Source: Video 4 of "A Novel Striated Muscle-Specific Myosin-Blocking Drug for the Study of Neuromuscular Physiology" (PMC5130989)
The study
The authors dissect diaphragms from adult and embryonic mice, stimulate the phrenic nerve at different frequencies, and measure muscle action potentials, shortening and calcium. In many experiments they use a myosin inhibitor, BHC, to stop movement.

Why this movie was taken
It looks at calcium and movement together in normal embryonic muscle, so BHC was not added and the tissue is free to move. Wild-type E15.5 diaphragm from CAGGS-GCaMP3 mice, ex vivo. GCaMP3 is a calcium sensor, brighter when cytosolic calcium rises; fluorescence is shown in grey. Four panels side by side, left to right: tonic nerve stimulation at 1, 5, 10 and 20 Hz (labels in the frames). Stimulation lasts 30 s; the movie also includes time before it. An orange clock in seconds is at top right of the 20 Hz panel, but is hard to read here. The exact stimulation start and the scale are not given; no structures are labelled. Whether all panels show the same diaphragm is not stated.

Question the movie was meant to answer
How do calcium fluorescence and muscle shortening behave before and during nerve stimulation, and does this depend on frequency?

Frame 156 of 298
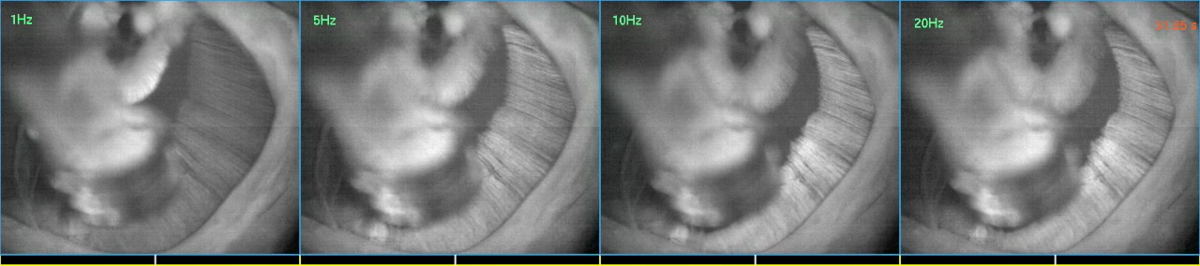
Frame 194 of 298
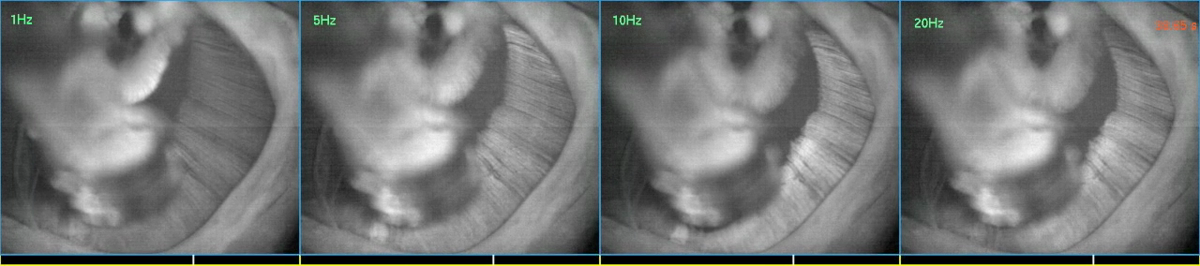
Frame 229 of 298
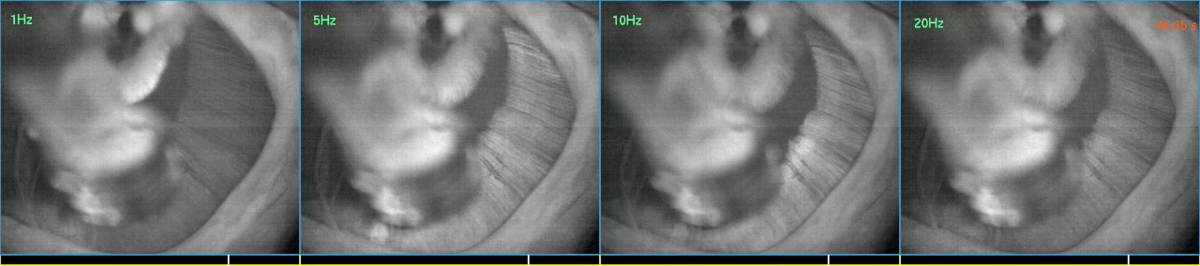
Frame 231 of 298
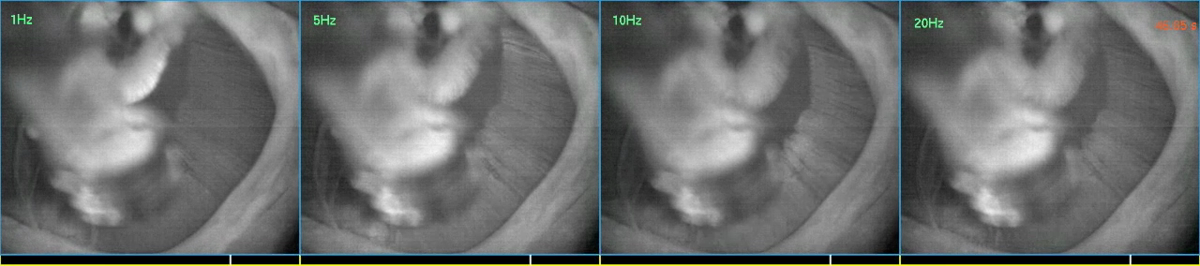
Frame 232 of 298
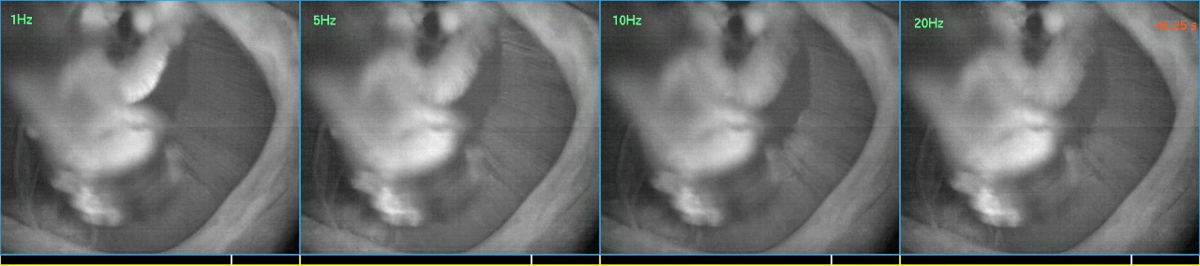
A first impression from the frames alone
During fast trains the muscle fails as independent sectors that drop out and recover, not as a uniform fade. Seen: groups of neighbouring fibres lose GCaMP3 signal for roughly one to a few seconds and partly recover, each sector on its own timing, first at 20 Hz and later at 10 Hz. The 5 Hz sheet hardly flickers. Known: branch-point conduction block, presynaptic release failure and falling muscle excitability can all make fibres miss impulses. Inference: whole fibre groups dropping and recovering together points upstream of single fibres, for example to immature axon branches that skip runs of impulses, with gap junctions possibly helping to synchronise neighbours. The background does not mention reversible, all-or-part failure in sectors, and averaging over the whole sheet would hide it.

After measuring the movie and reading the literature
Tiring embryonic muscle pulses in slowing, shared rhythm
When the nerve to an embryonic mouse diaphragm is driven at 20 Hz, neighbourhoods of muscle dim and rebound together in a rhythm that slows from under a second to a few seconds per cycle before the muscle fades; at 10 Hz similar but less regular dimming appears later.

What causes the failure could not be tested here: the movies contain no nerve or muscle recording, no direct muscle stimulation and no BHC version of this run. The evidence is one calcium recording per frequency plus one brightfield set.

What is seen is clear. An embryonic diaphragm driven at 20 Hz does not simply fade. After about ten seconds, neighbourhoods begin to dim and rebound together, shallowly at first, later deeply, until the sheet falls to a dim plateau. Six of 7 sectors at 20 Hz show repeated rebounds and all 7 at 10 Hz show late events; 5 Hz stays nearly flat.

The first reader's dropouts are therefore real. What still frames hid is their order. At 20 Hz the last interval is the longest in 5 of 7 sectors; in the clearest, intervals stretch from 0.8 to 3.6 s. At 10 Hz this holds strictly in only 2 of 7, so I claim slowing for 20 Hz alone.

'Independent sectors' is only partly right. All 985 tested pixels of the lower 20 Hz sector follow its rhythm, although fibres are not resolved and 46% pass the same test at 5 Hz on tiny common drift. Correlation is gone by 20 rim positions. Yet peaks align over long stretches and the last rebound slides smoothly along much of the rim, with a step near the middle. Troughs fall more slowly than after stimulation ends, which fits skipped impulses or staggered stopping.

Five frames a second could strobe a 10 or 20 Hz train. Video 3, brightfield at 0.12 s per frame, answers this: shortening at 20 Hz lengthens its cycles in 3 of 3 bands up to the largest event, with one reversal in one band and an earlier last event in two. Thus 2 of 2 wild-type embryonic 20 Hz recordings show it, possibly from the same animal. Adult movies lack the rhythm, though adult Video 2 has unexplained whole-field swings.

The cause is inferred. Synchrony favours a slow excitability change shared by many fibres, perhaps in motor axons, with potassium a candidate; the model that suggests this predicts desynchrony and uses higher rates. Muscle potassium, coupling and electrode threshold remain open.

The source paper, the nearest known work, already mentions flashing at the end of these panels and rebound before failure. In Figs 6 and 7 and the text read I found no shared, slowing, phased rhythm. Classic diaphragm papers were out of reach, so this is a new case of a known kind.

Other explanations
1. Muscle or interstitial potassium, with or without coupled myotubes: about 30%. For: smooth phase gradients, embryonic stage. Against: steps near positions 52-58; no coupling data.
2. Failure at individual synapses (transmitter run-down, or the source paper's intermittent AP failure): about 15% as the whole explanation. For: intermittent APs were recorded in adult fibres; Vamp2 mutants fail early. Against: independent synapses would average out, whereas neighbourhoods share the rhythm.
3. Artefact of any kind as the whole explanation: about 10%.
 - Strobing (nominal 5 frames/s against 5, 10, 20 Hz). For: rates are multiples of the frame rate. Against: Video 3 slows similarly at 0.12 s per frame; a fixed beat would not slow. It weakens 5 Hz as a control for fast cycling, not for 1-5 s dropouts.
 - Movement or thickness. For: no BHC; edge correlates with calcium. Against: the band is near the fixed insertion and brightness changes along the fibre length; edge movement is not raised in 2 of 3 places. The paper says BHC calcium data exist but does not show them.
 - Saturation or bleaching: failure reverses, 5 Hz is stable.
Within the axonal 45%, threshold wandering at the stimulating electrode cannot be told from branch failure.

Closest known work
Nearest: PMC5130989 (source; passages opened). Same movie; reports flashing and rebound. Left as new: the rhythm is shared across neighbourhoods, slows at 20 Hz and is phased along the rim.
PMC5798932 (same laboratory; passages opened): P7 diaphragm, several AP-failure profiles, perisynaptic potassium in fatigue; no sector rhythm in the passages read.
PMC6262085 (passages opened): axon model with potassium-driven block and recovery at 50-200 Hz; predicts desynchronised firing.
PMC13124058 (passages opened): clustered firing and silence in rat CA1 under constant stimulation; brain, faster.
PMC11177202 (abstract only): regional gene expression in embryonic diaphragm.
Classic work on presynaptic conduction failure in rat diaphragm is recalled from memory; not found by search.

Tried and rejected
Rejected: aliasing as the whole cause (Video 3); whole-frame flicker or compression (sectors differ in phase, 5 Hz flat); fully independent sectors; sparse random failure inside a sector.
Went against my reading and kept in view: weak slowing at 10 Hz (2 of 7 sectors, r = -0.54); one reversal and an early last event in Video 3; 46% pixel participation at 5 Hz from small common drift, with lower-upper correlation 0.56-0.65 there; poor lagged correlation between distant 20 Hz sectors; tendon-edge movement not raised in 2 of 3 places; whole-field swings in adult Video 2.
Corrected: the first 10 Hz correlation matrix leaked the end of stimulation and was recomputed. Adult and embryo correlation lengths were not compared, since the movies carry no scale.

